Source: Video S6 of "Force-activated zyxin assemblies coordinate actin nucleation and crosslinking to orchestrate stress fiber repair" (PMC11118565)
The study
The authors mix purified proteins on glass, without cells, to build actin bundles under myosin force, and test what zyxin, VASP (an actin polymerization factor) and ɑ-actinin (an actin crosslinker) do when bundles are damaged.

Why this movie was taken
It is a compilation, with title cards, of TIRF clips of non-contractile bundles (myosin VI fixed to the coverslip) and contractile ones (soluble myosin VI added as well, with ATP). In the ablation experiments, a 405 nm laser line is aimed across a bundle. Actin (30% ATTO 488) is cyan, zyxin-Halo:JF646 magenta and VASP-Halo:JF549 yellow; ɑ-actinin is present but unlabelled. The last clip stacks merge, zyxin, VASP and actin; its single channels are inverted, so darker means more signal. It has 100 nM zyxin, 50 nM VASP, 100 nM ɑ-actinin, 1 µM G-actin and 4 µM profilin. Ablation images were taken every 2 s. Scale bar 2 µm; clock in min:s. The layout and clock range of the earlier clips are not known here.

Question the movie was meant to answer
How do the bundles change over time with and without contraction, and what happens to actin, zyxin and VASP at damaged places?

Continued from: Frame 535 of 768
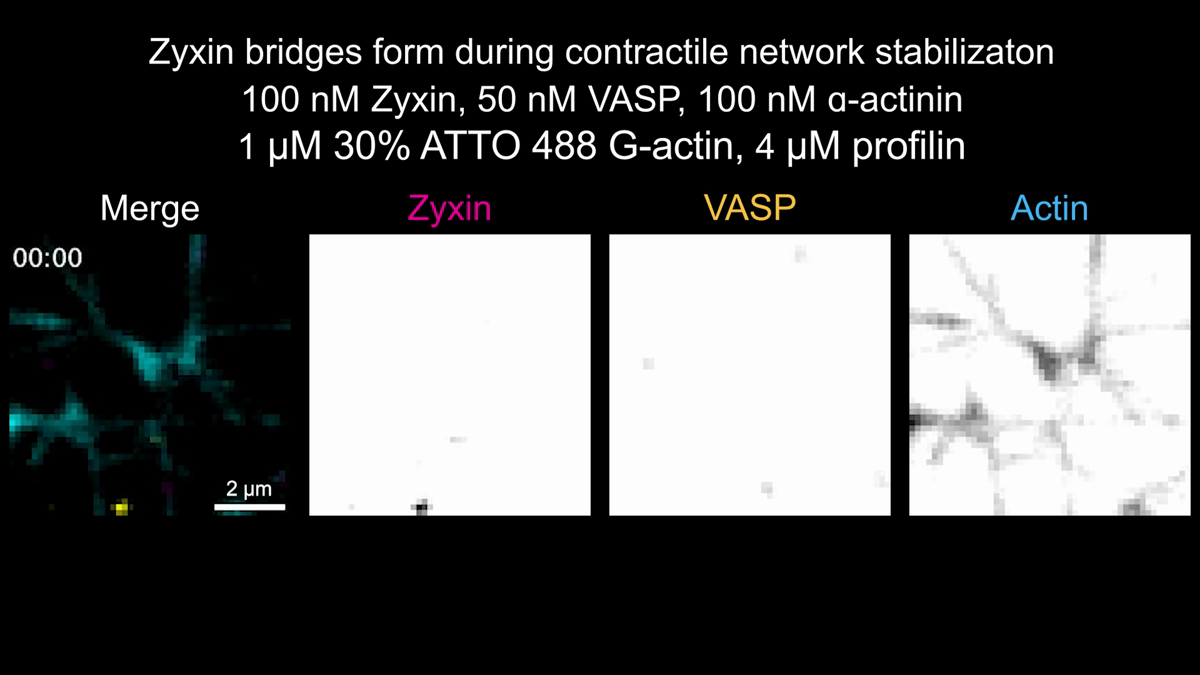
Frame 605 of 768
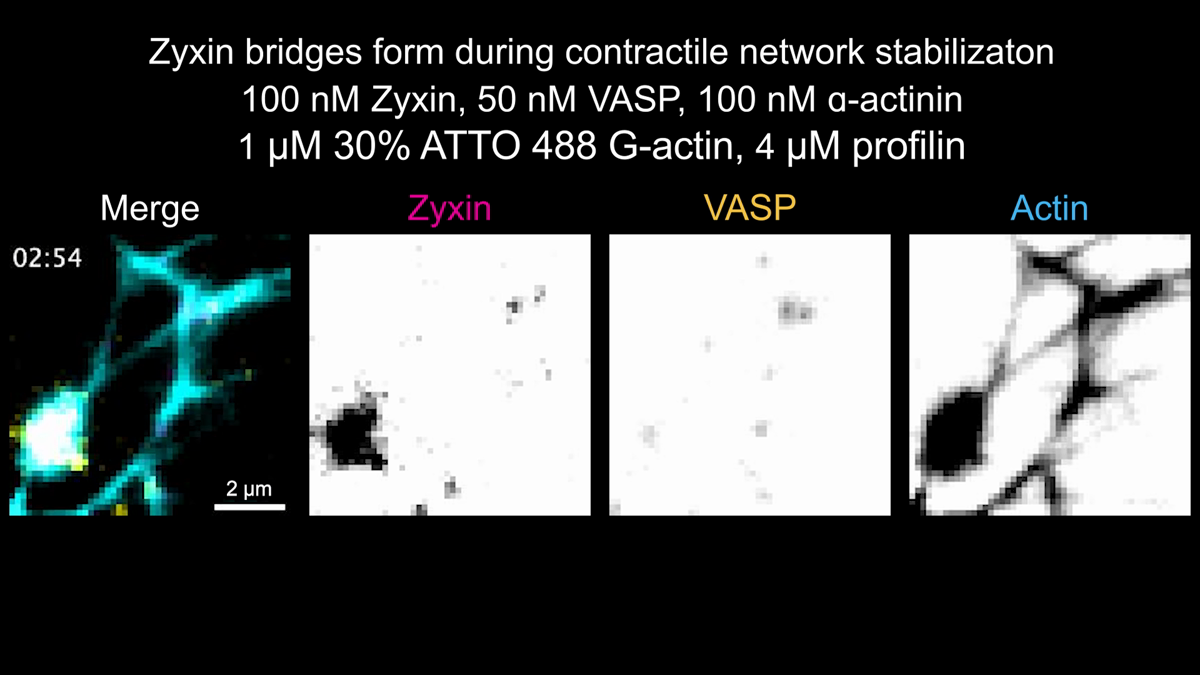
The network is now contracting, presumably as soluble myosin VI slides filaments together, and a protein bridge forms and fails within it. As strands are drawn apart near the central node, one labelled protein gathers there by 00:09 and by 00:21 forms a dense patch about 1.3 µm long between the tip of a thick arm and the neighbouring strand. Almost no actin lies under it, so filament abundance cannot explain the binding; a few strained or broken filaments probably hold it. The other protein is weaker and fluctuating at first, then strong at 00:54–01:06. The patch lasts until 01:09 and is gone by 01:15, after which the arm tip pulls away: the link probably broke.

The single-panel labels call this patch VASP, but the merge draws it as zyxin. The merge is probably right, because the title names zyxin bridges and VASP would be expected to follow zyxin.

From about 01:30 to 02:54 a thick bundle arm enters as a tapered mass and rounds into a compact focus, while its links to neighbouring nodes thin into tethers, as expected when filaments are pulled out of a connecting bundle. Neither non-contractile run did this. By the merge, VASP fills this focus and zyxin does not, so dense actin alone does not bring zyxin. Actin's jump in the first 10 seconds is too fast for growth alone and may partly be filaments settling into focus.

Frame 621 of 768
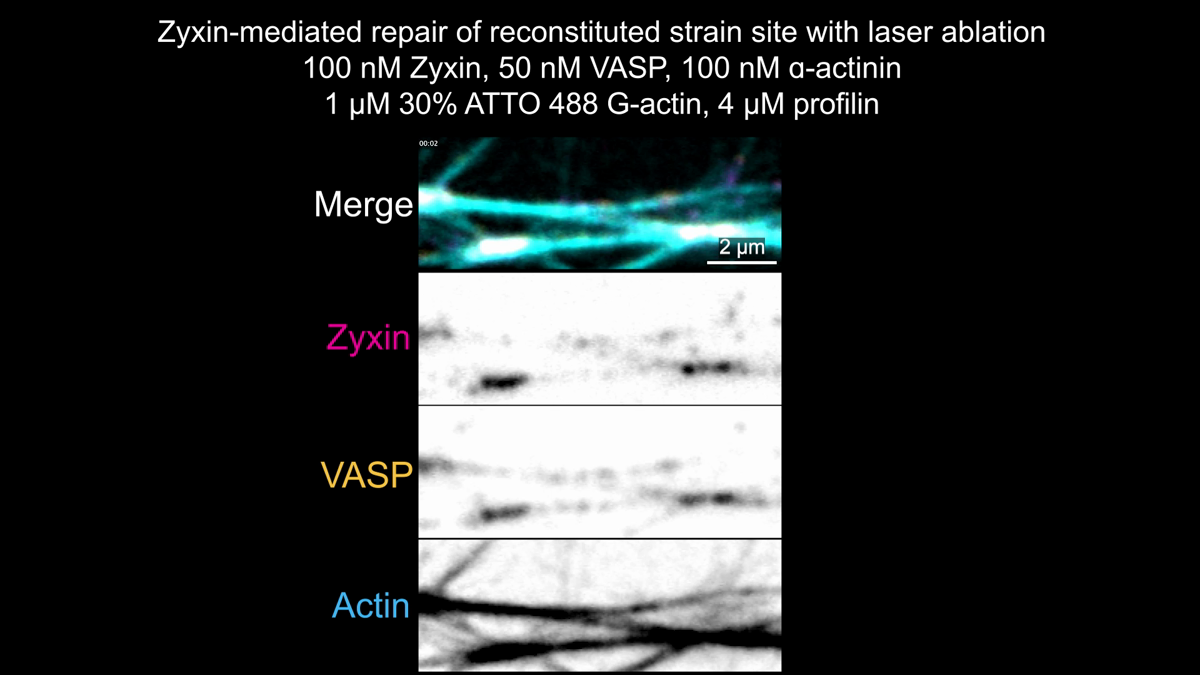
The system is now a set of actin bundles in the laser-damage experiment. This is a different field, so the straighter bundles are not the earlier network relaxing. At 00:02 two thick bundles run nearly parallel and converge where finer strands join them. Neither has a clear break, so either the cut is still to come or the damage is not yet visible.

Zyxin and VASP are already enriched together in two elongated patches on the lower bundle, with only faint, broken signal along the upper one. Dense actin alone does not explain this, because equally dense stretches carry little of either protein. They probably mark places where zyxin holds VASP, perhaps on strained filaments, though trapped clusters are possible.

These patches are the baseline: a response to damage needs new zyxin and VASP at the cut. Actin must also be lost and then return there, and since light can bleach actin without cutting it, recoil or thinning would be stronger evidence of damage.

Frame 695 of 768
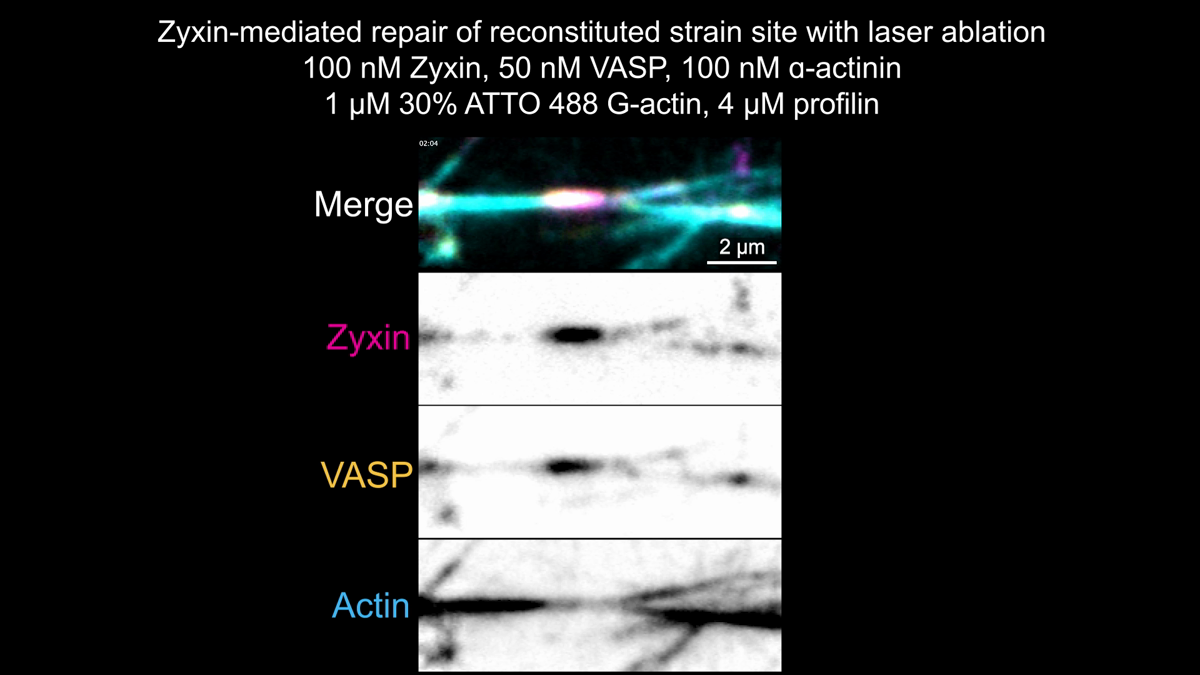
The laser has damaged both bundles, and the surviving one recruits zyxin, then VASP, and begins to regain actin exactly where it is thinned. The cut appears between 00:02 and 00:04: the lower bundle is severed and its end draws back into a clump that fades, so tension is truly released there. The upper bundle stays joined by a faint strand across about 2 µm, probably now carrying more of the load.

Zyxin is building on this weak stretch already at 00:04 and is dense by 00:12, then lengthens along it. Since actin is sparse there, filament abundance cannot explain the binding; strained filaments are the likely attraction. VASP lags by a few seconds, reaches about four fifths of its final level by 00:24 and creeps up for another minute, as if zyxin provides its docking sites. In cells too, zyxin gathers at strain sites within seconds and brings α-actinin and VASP (PMC3749209). On the severed clump zyxin halves within the first two seconds while an uncut node loses little, fitting loss of tension; VASP dims almost everywhere at first, so the light probably bleached some.

Actin in the weak stretch roughly triples by 02:04, to at most 40% of its level before the cut. Most returns inside the zyxin–VASP patch and beside the dense stump, with little on the far side, so VASP-driven growth within the patch is a likely source. The strand holds: repair is under way but incomplete.

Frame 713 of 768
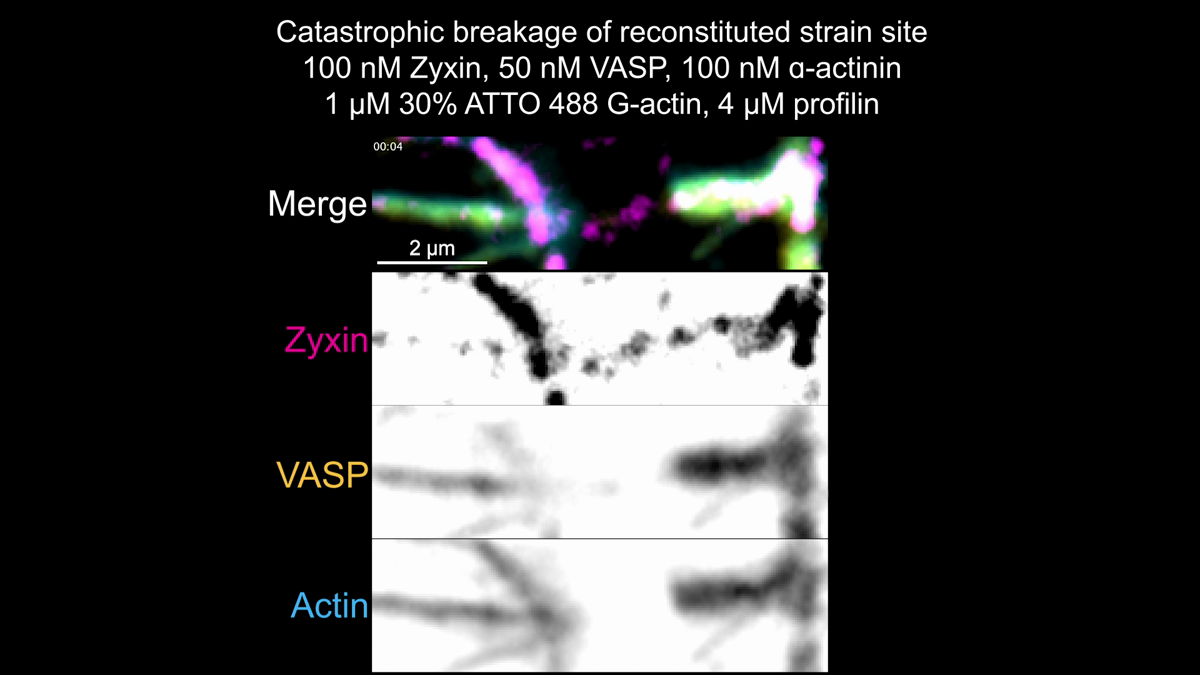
The system is now a different bundle, and it has just lost its middle. At 00:02 a thick, VASP-rich bundle still joins two junctions, with zyxin concentrated at both ends and only thin along the centre. Two seconds later about 1.6 µm of it has no detectable actin at this contrast, and the thicker stump ends abruptly. This speed, and a cut end so like the previous clip, point to the laser and not to slow tearing under myosin VI. The "catastrophic breakage" of the title is a further failure still to be shown.

Zyxin alone still crosses the gap, as a weakened beaded line joining the two sides. It probably marks a few surviving, strained filaments too thin to see, although zyxin left on the glass could look similar. Zyxin also strongly coats the oblique bundle at one edge of the gap, but is sparse on the bundle running into that junction, so actin density alone does not set its binding.

VASP instead largely follows dense actin, strongest on the thick stump, and has been lost from the gap along with it. With VASP and actin both nearly gone there, growth across the gap starts from little. A break should make the line part or recoil.

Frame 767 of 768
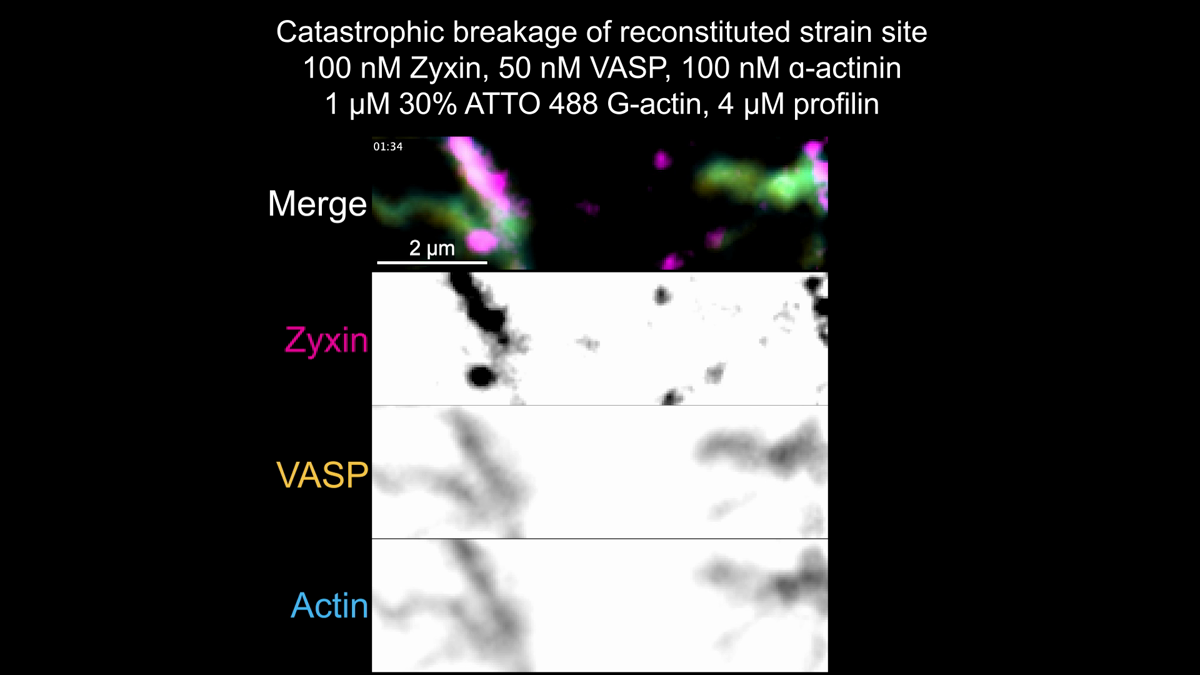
The weak link fails before enough actin is rebuilt. Zyxin strengthens in the gap, forming a dense segment by about 00:18 and a nearly continuous strand at 00:34. VASP follows as a faint taper from the junction, strongest before about 00:45, but actin in the gap stays below detection. Meanwhile the two sides already draw apart, from about 1.6 µm at 00:04 to 2.3 µm at 00:34 and 2.8 µm at 00:58, so the zyxin strand is being stretched, or the stumps eroded, while it lasts. By 00:44 it no longer reaches the thick stump, and between 00:58 and 01:02 most of it vanishes; only a short segment reappears briefly at 01:24.

The gap keeps widening at a similar slow pace afterwards, probably limited by drag from the surface myosin VI. The clear change is in shape: from about 01:10 the bundle behind the junction becomes wavy, and by 01:34 the opposite stump is bent, so tension has been lost. The sudden loss of the strand makes residue on the glass less likely than zyxin leaving as strained filaments broke or relaxed. Zyxin on the thick stump had fallen most of the way by 00:34, before the strand failed, so that decline does not report the final break. The stump's actin also fades, perhaps from bleaching. Zyxin persists on the oblique bundle, which may still be loaded. Recruitment therefore does not guarantee repair; myosin pulling probably outpaced actin regrowth and crosslinking.

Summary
This cell-free system turns crosslinking, actin growth and motor pulling into a minimal stress fiber. In two ten-minute non-contractile runs, wavy filaments first straightened into thicker, branched strands without gaining actin, then gained actin and settled with fixed nodes. α-Actinin built up in patches along these strands by 04:00 and then nearly kept pace with actin, while zyxin stayed as sparse spots, one of them at the core of a growing aster.

With soluble myosin VI, a bridge about 1.3 µm long, probably zyxin, spanned an almost actin-free link from 00:21 to 01:09 and then failed; actin drew into a compact focus from about 01:30 to 02:54. After laser damage between 00:02 and 00:04, one bundle was severed. Its neighbour kept a thin actin strand where zyxin was dense by 00:12, VASP followed within seconds, and actin roughly tripled by 02:04, still at most 40% of its earlier level. In the last clip a bundle lost its middle within two seconds. Zyxin bridged the gap and grew denser while the sides slowly drew apart, but no actin returned; the bridge collapsed between 00:58 and 01:02 and the bundle went slack. Zyxin thus probably binds strained filaments and leaves when they break, and VASP-supported regrowth must outrun pulling.

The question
Largely answered for recruitment, partly for repair. Without contraction, bundles coarsen, gain actin and then stabilise without broad zyxin recruitment (frames 23–517). With contraction, a bridge forms and breaks, and actin condenses into foci (frames 535–605), though the zyxin and VASP panel labels there conflict with the merge and protein concentrations also differ.

Recruitment to damage is clear: zyxin, then VASP, build up where actin is thinned (frames 621–695), and zyxin fills the gap that later breaks (frames 711–767). Actin recovers steadily but incompletely in the first damaged bundle, mostly inside the zyxin–VASP patch and beside the dense stump, and not detectably in the second. Without a zyxin-free control, the movie cannot show that zyxin causes the repair.

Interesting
1. Zyxin may report unloading as well as strain. On the severed bundle it halved within two seconds of the cut, while an uncut node lost little. Moderately sure; bleaching or filament loss could contribute, and on the stump of the last clip zyxin fell before the final break, so not every decline marks a rupture. Test: stretch and release one bundle with an optical trap while measuring zyxin.

2. What separates repair from rupture may be VASP and actin left at the cut. In the repaired bundle a visible actin strand survived and VASP became dense with zyxin within about 20 s; in the ruptured one zyxin filled the gap but VASP stayed a faint taper. Moderately sure of the contrast, less of the cause, since there is one example of each. Test: vary cut depth and use zyxin unable to bind VASP.

3. Without soluble myosin, an aster grew with a zyxin spot at its core from about 01:42 onward, in most time points, whereas other dense actin rarely had one. A zyxin–VASP cluster may have fed many filaments at once. Fairly sure of the coincidence, low confidence in the cause, since VASP was unlabelled and zyxin could have bound the core later. Test: label both proteins, and omit VASP.

